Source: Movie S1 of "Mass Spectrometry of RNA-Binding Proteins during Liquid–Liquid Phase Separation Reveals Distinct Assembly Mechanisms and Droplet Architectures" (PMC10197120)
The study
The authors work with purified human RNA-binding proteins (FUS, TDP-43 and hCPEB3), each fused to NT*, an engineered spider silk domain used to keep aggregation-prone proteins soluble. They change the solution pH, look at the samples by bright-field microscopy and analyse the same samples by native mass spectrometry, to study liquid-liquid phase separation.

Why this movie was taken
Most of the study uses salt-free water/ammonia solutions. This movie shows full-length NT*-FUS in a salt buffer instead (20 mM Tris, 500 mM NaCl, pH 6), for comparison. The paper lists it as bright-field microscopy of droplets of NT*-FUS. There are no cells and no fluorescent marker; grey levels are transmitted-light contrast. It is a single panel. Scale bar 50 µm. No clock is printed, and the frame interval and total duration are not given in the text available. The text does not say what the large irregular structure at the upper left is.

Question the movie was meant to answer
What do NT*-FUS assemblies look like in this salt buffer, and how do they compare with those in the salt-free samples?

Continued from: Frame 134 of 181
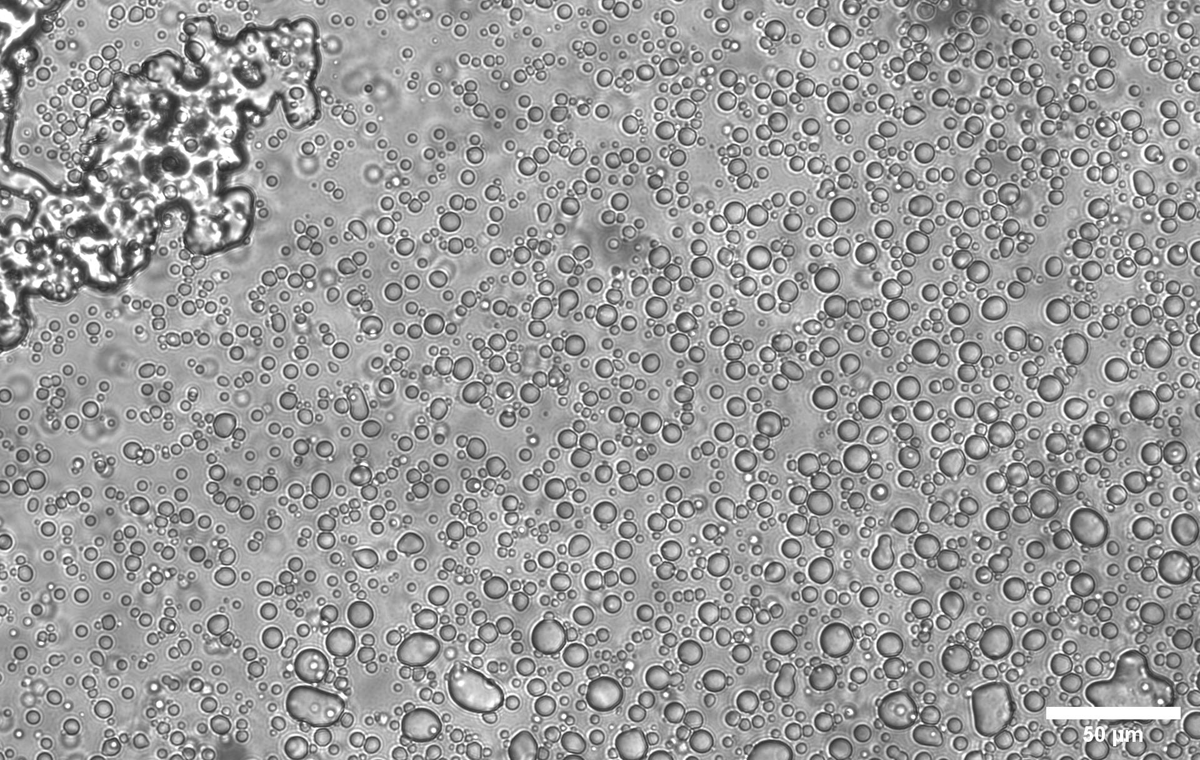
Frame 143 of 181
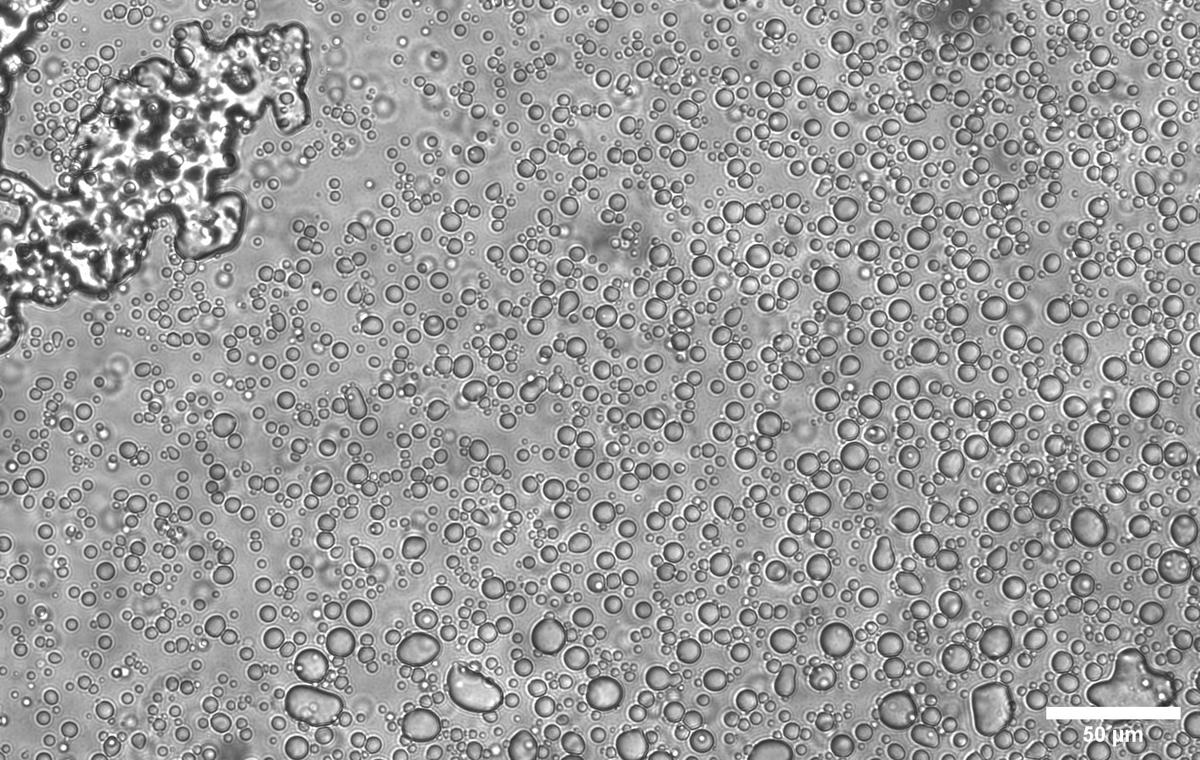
The NT*-FUS droplets continue the same cycle of joining and slow rounding. The two waisted bodies from the last view both move on: the upright one in the far field has a shallower waist and is now more flask-shaped, though hardly less elongated, while the one between the large bodies has smoothed to an oval. Neck filling before overall rounding supports reading them as mergers of viscous liquid. The teardrop nearby is rounder too. Toward mid-field, a droplet and its small neighbours give way to a slanted, elongated body, probably a new merger, and another round droplet in the far field has become pointed.

The multi-droplet club below the hook stays long, still consistent with glass contact or stiffer protein. Specks gather along the upper edge of the bean without clearly reshaping the rest of it, and the block-shaped and lobed bodies keep their corners and notches.

The porous mass slides about 4 µm as a unit, passing attached droplets without visibly absorbing them. Late in the interval it jumps about twice its usual step in a single frame, and the lobed body shifts by just under 1 µm at the same moment, so a brief disturbance of the chamber probably nudged both while most attached droplets stayed put.

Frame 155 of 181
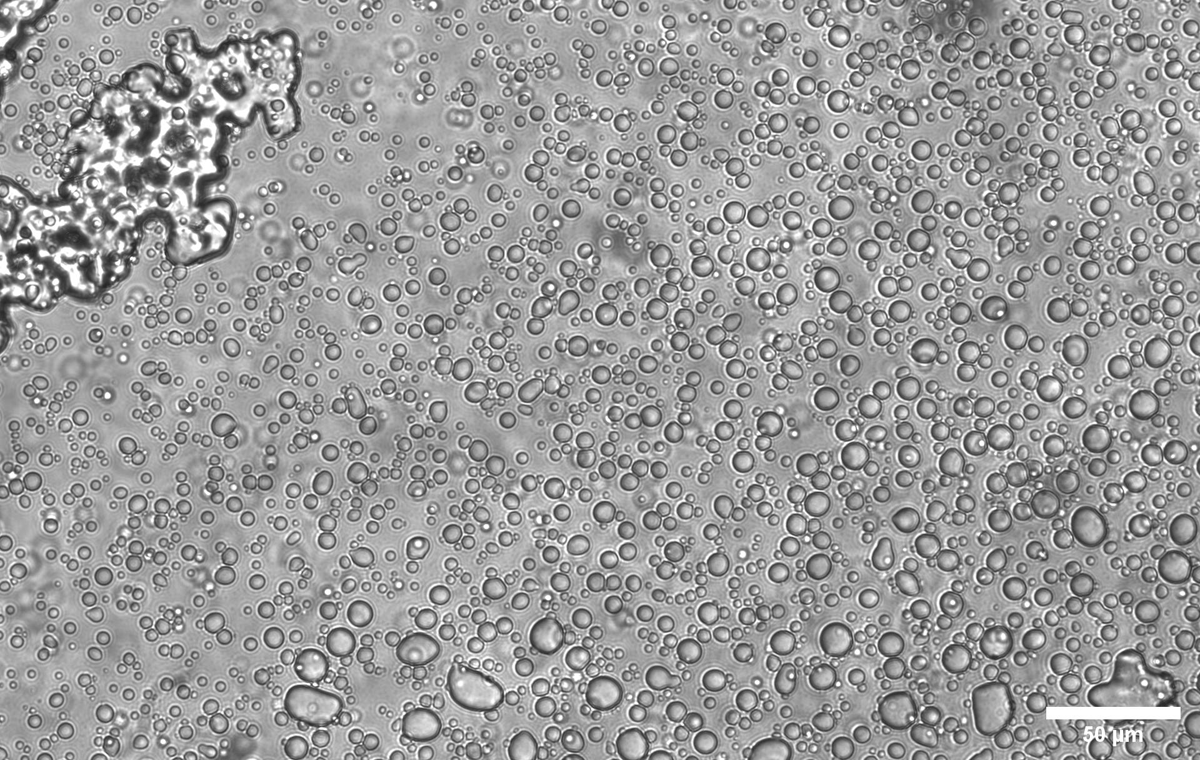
Beside the porous mass, the NT*-FUS droplets show three mergers at different stages. Near its lower lobe, a tight group becomes a short capsule by mid-interval, then a slanted oval. A little farther out, neighbouring droplets join later and are still dumbbell-shaped at the end. Below these, a straight-sided upright capsule shortens to an oval. Joining is still quick and the dense phase still flows, but rounding has slowed: freshly merged small and mid-sized bodies lose their elongation about half as fast per frame as those in the first fifty frames. Suspended droplets still move almost as far from frame to frame, so a changed frame interval is unlikely. Gradual stiffening of the protein network or growing contact with glass and neighbours would fit. The flask-shaped body in the far field has lost more of its waist but stays long.

The bean loses the specks along its upper edge, and that edge now looks smoother. Absorption with slow relaxation would fit, but drift of the specks out of view would look similar. The multi-droplet club stays long, the block-shaped body keeps its outline, and the lobed body's side arm begins to pull in at the end.

The porous mass slides about 4 µm further as a unit, leaving behind attached droplets that remain separate from it.

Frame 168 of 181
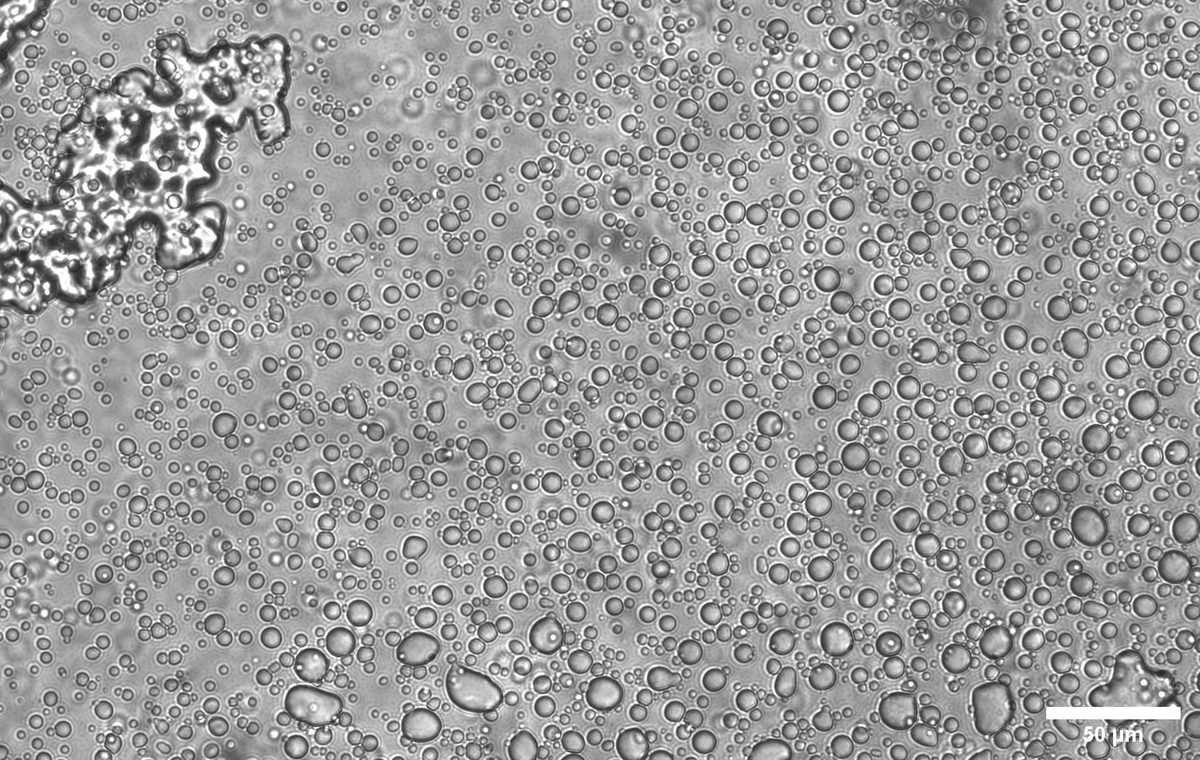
The NT*-FUS droplets are still fluid, and a merger followed from the last view completes its neck-filling stage. The dumbbell outside the porous mass's lower lobe loses its waist within a few frames and ends as a smooth, elongated bean, while the small three-cornered droplet beside it becomes a plumper oval. In the far field, the flask-shaped body has nearly lost its neck and is now a slanted teardrop. A mid-sized pair near the lobed body, joined just before this interval, is still clearly elongated at the end of it, whereas a similar pair beside the lobed body early in the movie was nearly round after a comparable time.

New teardrops, one toward the far side and another between the large bodies, suggest that droplets are still taking in smaller neighbours. The row of near-touching droplets below the lower lobe stays separate, so joining probably still waits on film drainage.

The lobed body's side arm pulls in by more than 1 µm within the first few frames and then stops. Sudden retraction after a long hold is what a contact line does when it comes free of a pinning point, so part of this body was probably held by the glass rather than solid. The bean and block-shaped bodies hold their outlines, and the club stays long. The porous mass drifts 3-4 µm further, unreshaped.

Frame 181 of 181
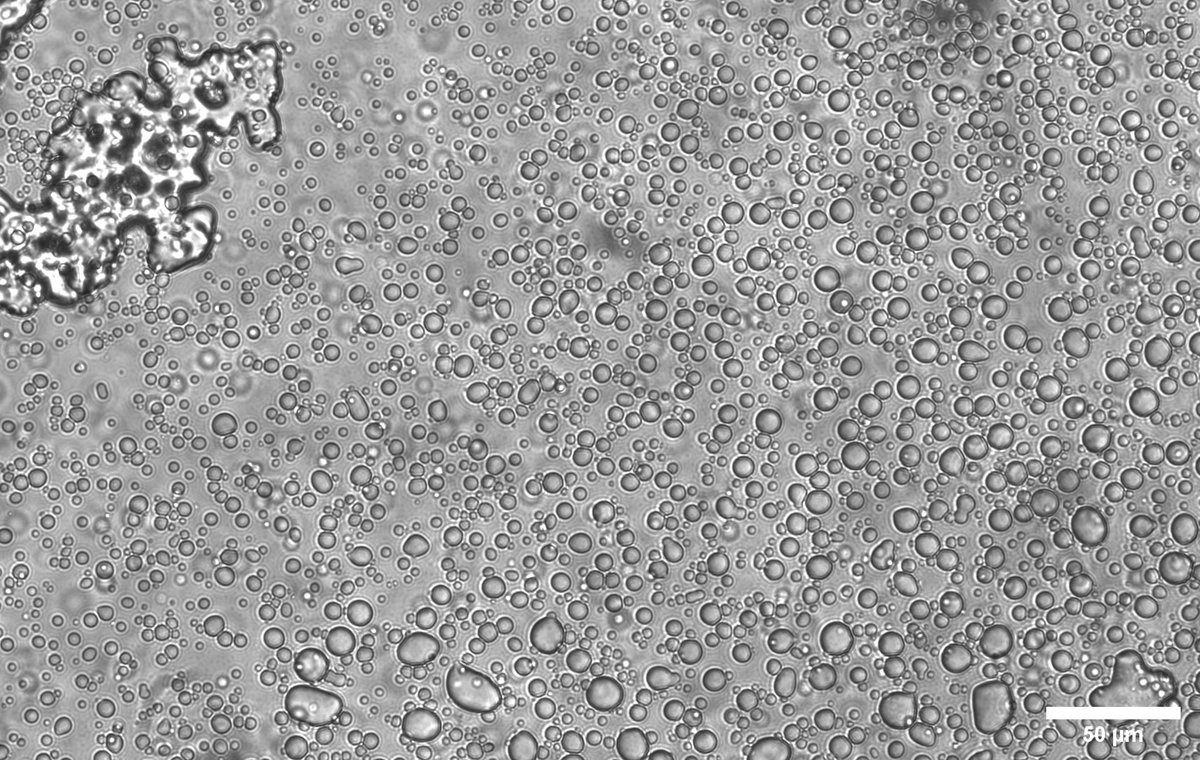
The NT*-FUS droplets are still joining at the end of the movie. Below the porous mass, a small touching pair turns waisted and then becomes a short capsule within the last few frames, so neck filling remains quick. The bean-shaped droplet outside the lower lobe has not rounded. It now lies at a different angle with one end bulging, so it may have pivoted on the glass or taken in a neighbour.

The club, the large bean, the block-shaped and the lobed bodies change little here while specks collect over the bean and a rounder neighbour. The porous mass moves 3-4 µm further, unreshaped, now at about half its initial pace per frame.

Overall, this salt buffer supports a viscous liquid that coalesces throughout but rounds about half as fast at the end as at the start. Even the large irregular bodies have become more compact: the bean's concave side has filled by about 5 µm, and the lobed body has pulled in its upper lobe and side arm. The mass behaves as a separate cohesive material, probably gelled or aggregated, though its composition is unknown. Without a frame interval or a salt-free sample here, neither viscosity nor a difference between buffers can be judged.

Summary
NT*-FUS has already separated at frame 1 into dense, protein-rich droplets in a dilute solution. Weak contacts, mainly tyrosine-arginine in other work [PMC5927716], probably hold the dense phase together, with charge attractions screened by 500 mM salt. Droplets above about 7 µm stay put from view to view, while most of those below 4 µm are still displaced. Tiny droplets become more numerous throughout the field, most strikingly near the porous mass, so fusion is offset by new arrivals and the typical droplet does not grow (a slight sharpening of focus may add to the count).

Neighbours fuse throughout. Necks fill within a few frames, and rounding takes from about fifteen to several tens of frames (frames 7-25, 48-65, 84-92, 155-168). Many near-touching droplets never join, probably because the film between them must drain first. Rounding slows: freshly merged small and mid-sized droplets lose elongation about half as fast per frame after frame 90-130 as before frame 50, and elongated bodies accumulate.

The large bodies also relax. The bean's concave side fills steadily by about 5 µm, the waisted and diamond-shaped bodies become ovals, and the lobed body pulls in its upper lobe (frames 50-110) and, in one quick step, its side arm (frames 152-158).

The porous mass drifts about 75 µm in all, slowing to about half its initial pace and largely keeping its shape. No frame interval is given, so absolute rates are unknown.

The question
The movie answers this partly. It shows clearly that in this buffer NT*-FUS forms mostly round, fluid droplets a few micrometres across, with some larger bodies of about 10-35 µm and a separate porous mass. Frame 1 shows the range of forms. Frames 7-25 and 48-65 show droplets fusing and relaxing, and comparing frames 1, 75 and 181 shows that even irregular bodies slowly smooth. The droplets therefore behave as a viscous liquid, one that rounds more slowly as the recording goes on. The mass looks more solid, but its composition is unknown. The comparison with salt-free samples cannot be made, because none is shown here. In other work GFP-tagged FUS at pH 7.2 was fully mixed at 500 mM KCl [PMC7889641], so the pH, the tag or the concentration probably allows condensation here.

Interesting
1. Rounding slows about twofold while suspended droplets move almost as far per frame as before (frames 7-25 against 153-180). The dense phase may be ageing, or glass contact and crowding may be adding drag. I am confident of the slowing, not of its cause. Size and this slowing may account for most of the bean's delay; the sudden retraction of the lobed body's arm points to pinning there. FRAP over time and fusion on passivated glass would separate these causes.

2. Bright specks over large bodies are of two kinds. Some come and go, as passing droplets would; others keep their place for tens of frames or more and move with the body (lobed body and bean, frames 40-181). The lasting ones could be droplets stuck to the surface or pockets of dilute phase inside. Confidence in which is low. Confocal stacks of labelled protein with a dye in the solution would tell.

3. The mass shows no visible fusion with droplets, and droplets near it are smaller than those farther away (median about 4.5 against 5.3 µm at frame 1, 3.9 against 5.4 µm at frame 181). It may be gelled protein that shields the glass from settling droplets or competes for protein, or the gradient may come from loading. The size difference is clear, its cause a guess. Labelled NT*-FUS, FRAP of the mass and samples without it would test this.

